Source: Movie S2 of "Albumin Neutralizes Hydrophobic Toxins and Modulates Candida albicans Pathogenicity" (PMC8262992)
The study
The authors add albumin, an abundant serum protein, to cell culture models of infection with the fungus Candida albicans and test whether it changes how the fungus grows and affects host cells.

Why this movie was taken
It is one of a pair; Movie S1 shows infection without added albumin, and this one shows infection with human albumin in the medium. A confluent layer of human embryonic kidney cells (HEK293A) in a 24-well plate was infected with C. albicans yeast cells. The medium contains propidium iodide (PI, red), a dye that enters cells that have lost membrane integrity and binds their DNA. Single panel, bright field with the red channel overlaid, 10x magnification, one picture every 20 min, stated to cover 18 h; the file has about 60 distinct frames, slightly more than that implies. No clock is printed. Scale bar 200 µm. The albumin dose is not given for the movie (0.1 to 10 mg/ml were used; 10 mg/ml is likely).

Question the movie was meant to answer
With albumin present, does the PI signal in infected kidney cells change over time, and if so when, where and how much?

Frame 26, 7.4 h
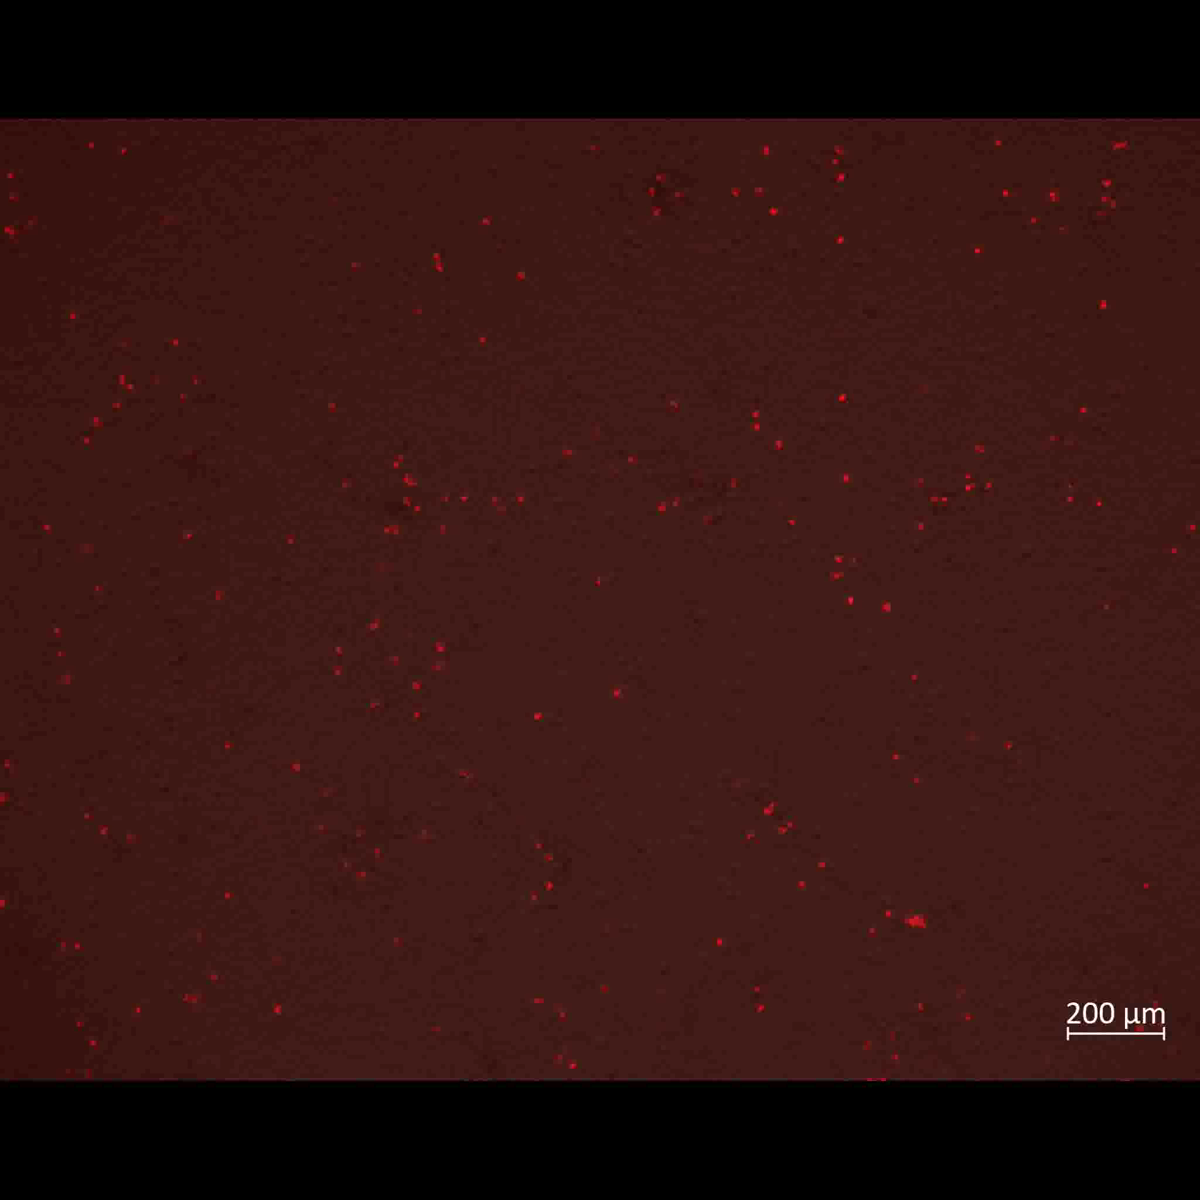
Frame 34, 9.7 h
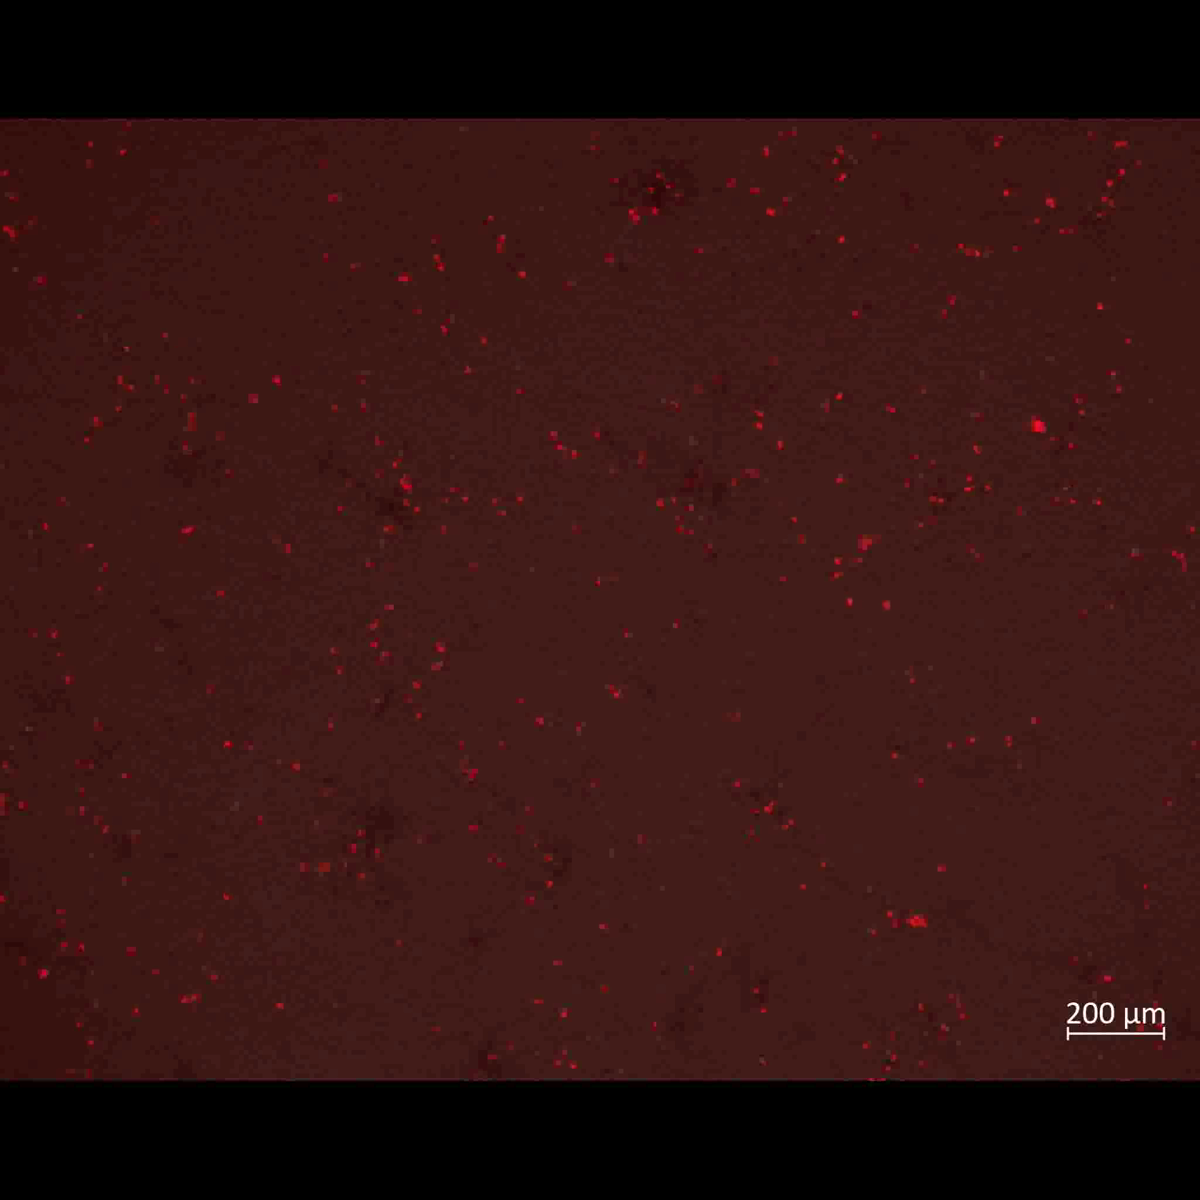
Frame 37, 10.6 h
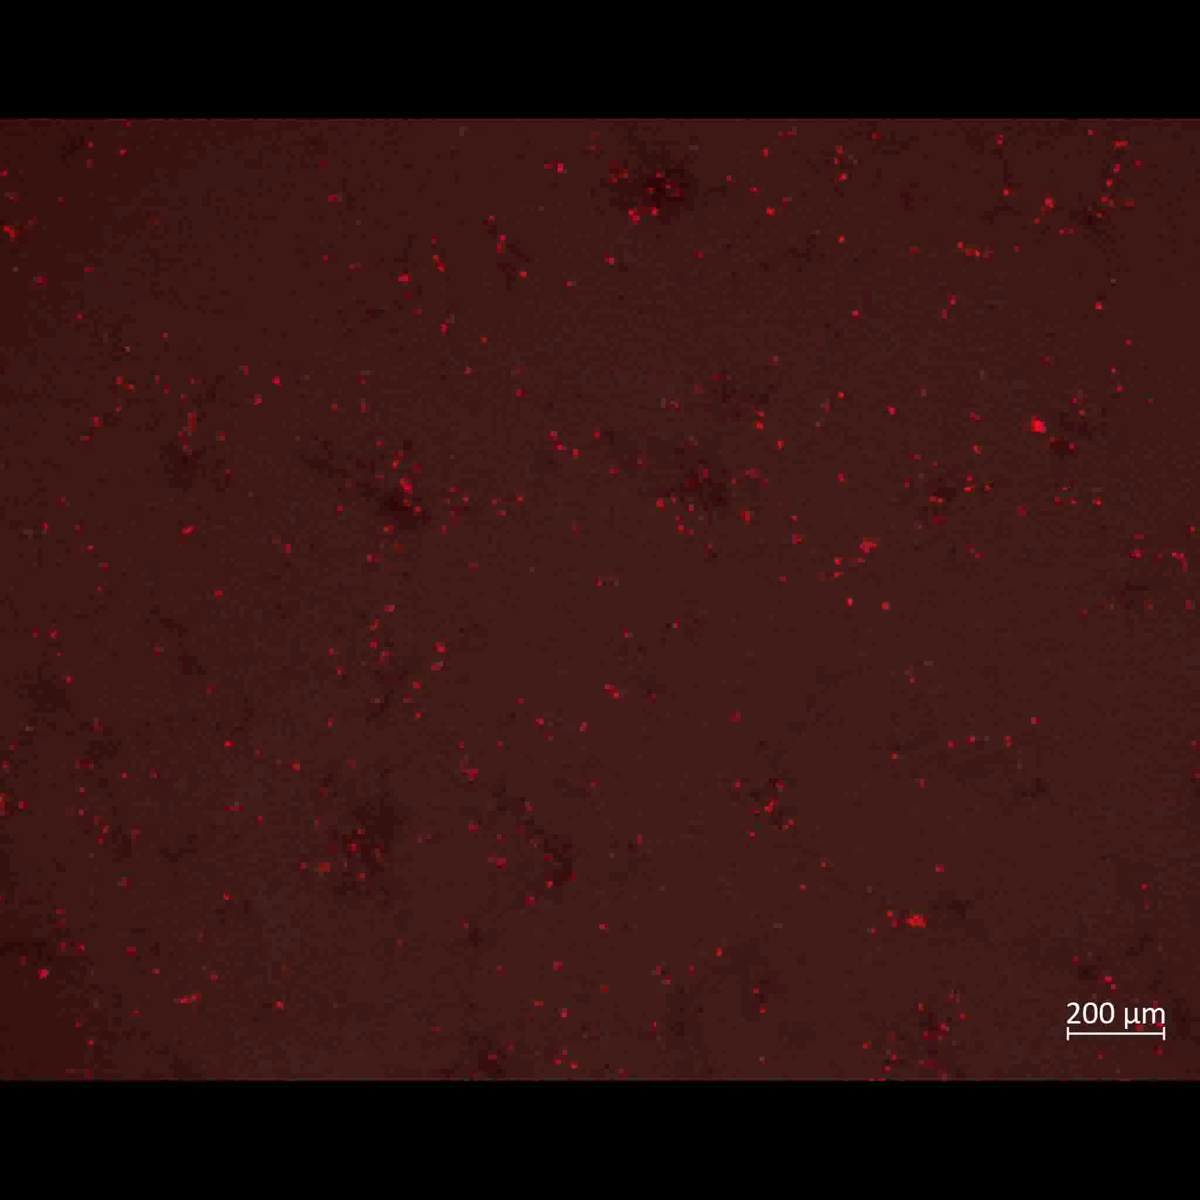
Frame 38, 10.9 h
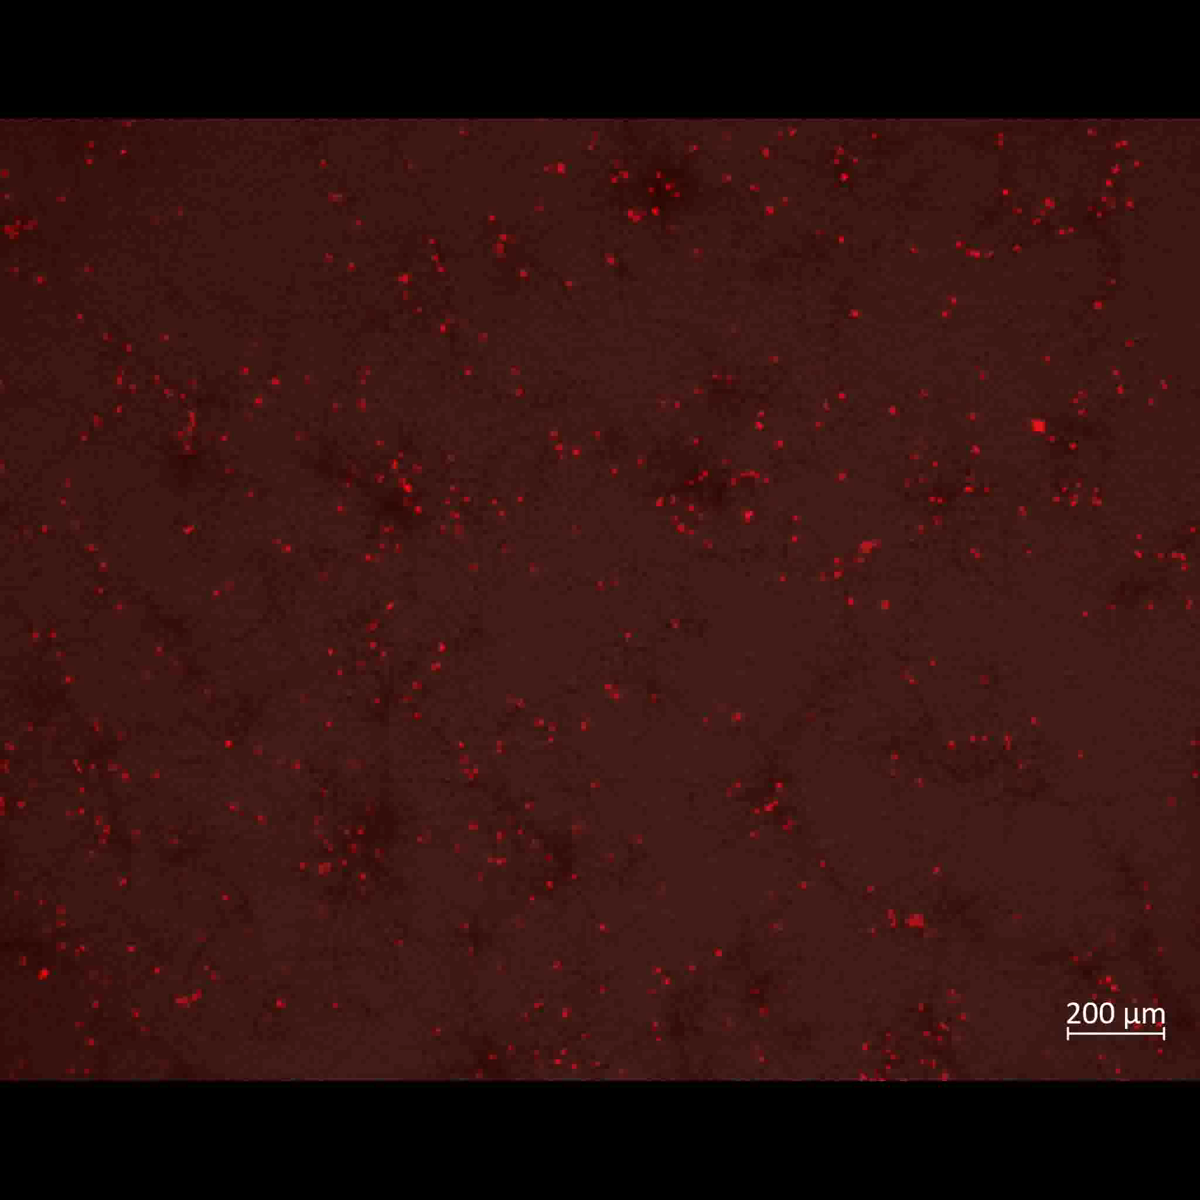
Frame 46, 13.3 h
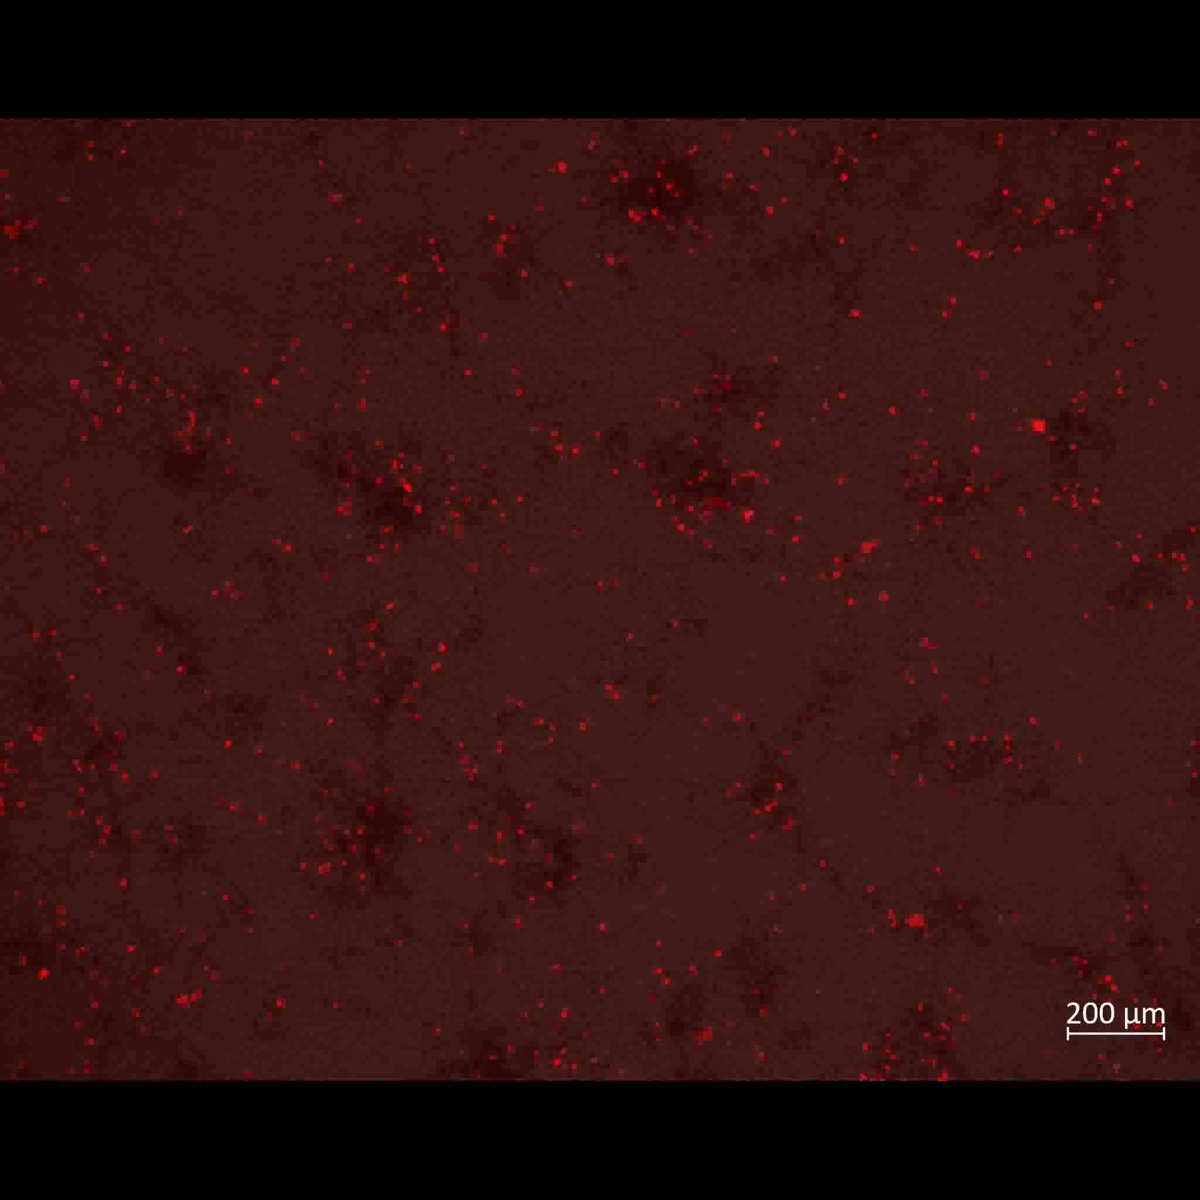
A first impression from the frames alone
Fungal cover and kidney-cell death uncouple after the network forms. Seen: between the refreshed frames at 10.9 and 14.5 h, clearly darkened sheet grows from about 5% to nearly 30% of the field, while PI points rise only from about 480 to 640. The death rate falls to about half that of 7.4-10.9 h. If each newly covered cell carried a fixed risk, this should have been the fastest period of death. Inference: lethality per unit of fungus falls. Albumin may hold free candidalysin below a membrane-damaging level, later hyphae may grow over cells rather than into them, they may express less Ece1, or only some kidney cells may be susceptible. Dense fungus hiding PI is the main rival.

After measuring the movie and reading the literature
Fungus outpaces cell death with or without albumin
In the albumin movie, between about 11 and 14.5 hours, the fungus darkens the field faster than kidney cells die, but the one movie without added albumin shows an even stronger mismatch at the same time, so albumin is not needed to explain it.

Death per contacted cell, which the claim needs, cannot be measured in these movies: hyphae are not resolved and there is no contact map. What can be tested is whether the mismatch between fungus and death is there, and whether albumin is required.

It is there. At fully refreshed frames of the albumin movie, PI-stained nuclei number 25, 160, 411, 567 and 723, so new deaths go 135, 251, 156, 156. Over frames 38 to 50 dark area rises from 5.2% to 27.7%. Deaths per added darkness fall to 0.30 of their former value (0.23-0.38).

Albumin is not required. Movie S1, without added albumin, gives 322, 672, 271, 313 new points, and deaths per added darkness fall further, to 0.18 (0.14-0.23). That is 2 of 2 movies, one field each.

Nor do dark places become safer with albumin. New deaths are enriched there 1.79-fold before, 1.85-fold during and 1.75-fold after the slowdown (21 of 254, 72 of 162, 70 of 174 points). New deaths fall everywhere, including the clearest quarter (23 to 10).

My preferred reading is that darkness is a late measure of thick fungus. Dead cells predict later darkening better than darkness predicts later death in 3 of 4 comparisons, but the exception is the very interval in question with albumin (0.17 against 0.27). So the lag is only partly supported. The cover threshold also exaggerates: area grows five-fold, mean density two-fold. After frame 50 the mismatch reverses with albumin but not in S1, a difference I cannot explain; a compression jump at frame 62 inflates it.

Hiding by fungus is not excluded. Stained nuclei do not dim under thick mats with albumin (1.00, n=52), but dim to 0.90-0.94 in S1 late, and crowding lowers detection (0.62 against 0.88). A rough correction moves the dip from 0.62 to 0.75. The shared bend at frames 37-38 falls on a codec refresh, so its sharpness may be false.

The paper already shows more fungus with less damage under albumin (Figs 1B, 1D, 4B, 4C). Its averaged 10 mg/ml PI curve has no clear halving in this period, which suggests the dip is not general. Crossing of cells without breach is published (PMC9246882). What remains is a modest description of two fields, with cause untested.

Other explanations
(a) Fungus hides PI (about 30% as a contributor). Against: nuclei already stained keep brightness at every darkness level with albumin (ratio 1.00, n=52 at OD>0.6, 38-50), with 10 of 199 lost under or becoming cover and 6 of 212 in the clear. For: in S1 brightness falls to 0.90-0.94 in dark places in 49-61 and 134 of 1,335 points are lost (61 of 577 in cover or becoming cover, 73 of 761 in the clear), so merging or mild dimming exists there. Spike-in recovery is 0.62 covered against 0.88 clear at frame 50 (S1 0.28 against 0.57 at 49), mostly crowding; a rough correction raises the PI ratio from 0.62 to about 0.75 (S1 0.40 to about 0.65). Cells dying dimly under a mat are not excluded.
(b) Codec withholding faint spots (about 25%): refresh jumps of 111, 106, 130 peaks. Both particle curves bend at frame 37-38, right at a refresh, so the sharp bend may be codec-made; refresh-to-refresh totals still show the dip.
(c) Albumin binding candidalysin as the cause of this mismatch: about 5%; S1 shows it more strongly. Albumin does go with fewer deaths overall (723 against 1,648 points, one field each).
(d) Hyphae grow over cells, lower Ece1, or a susceptible subset, in both conditions: about 15%; not testable; constant enrichment with albumin argues mildly against.
(e) Target depletion: unlikely with albumin; possible in S1's darkest quarter (216, 45, 15), confounded by crowding.
(f) Defocus or medium change: unlikely; dark areas branch and thicken in place.

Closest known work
Nearest: PMC8262992 (source, opened). Same: more fungus with less damage under albumin, at endpoint. Different: no time-resolved ratio of fungus to death, and no remark that the mismatch also occurs without albumin.
PMC9246882 (opened, passages). Same: live imaging with galectin-3 and PI shows fungal presence and host death are not locked; cells may be crossed without breach. Different: HeLa and Caco-2, single-cell, no albumin.
PMC5511855 (opened, passages). Isolates of similar hyphal length differ in invasion and damage; compares strains, not time.
PMC8755444 and PMC8577789: abstract openings only (cell repair against candidalysin; albumin raising C. glabrata damage).
Left as new: a small description, from one field per condition, that deaths per added darkness fall at about 11-14.5 h with and without albumin.

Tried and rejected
Dimming of existing nuclei (none with albumin; slight in S1). Drift (none). PI threshold (dip at four). Integrated PI and red area (same dip). Brightness normalisation (three, same fall). Spike-in (crowding explains part). Target depletion with albumin (not supported). My first claim that deaths outside cover prove darkness lags: withdrawn, since the area expectation explains most of it; cross-lag supports it in 3 of 4 tests. My first claim that covered places keep twice the rate: restated as 1.75-1.85 enrichment with albumin, not held in S1 late. Label changed from artefact, because the mismatch is measurable and its cause untested. Timing between refreshes rejected as codec-limited.

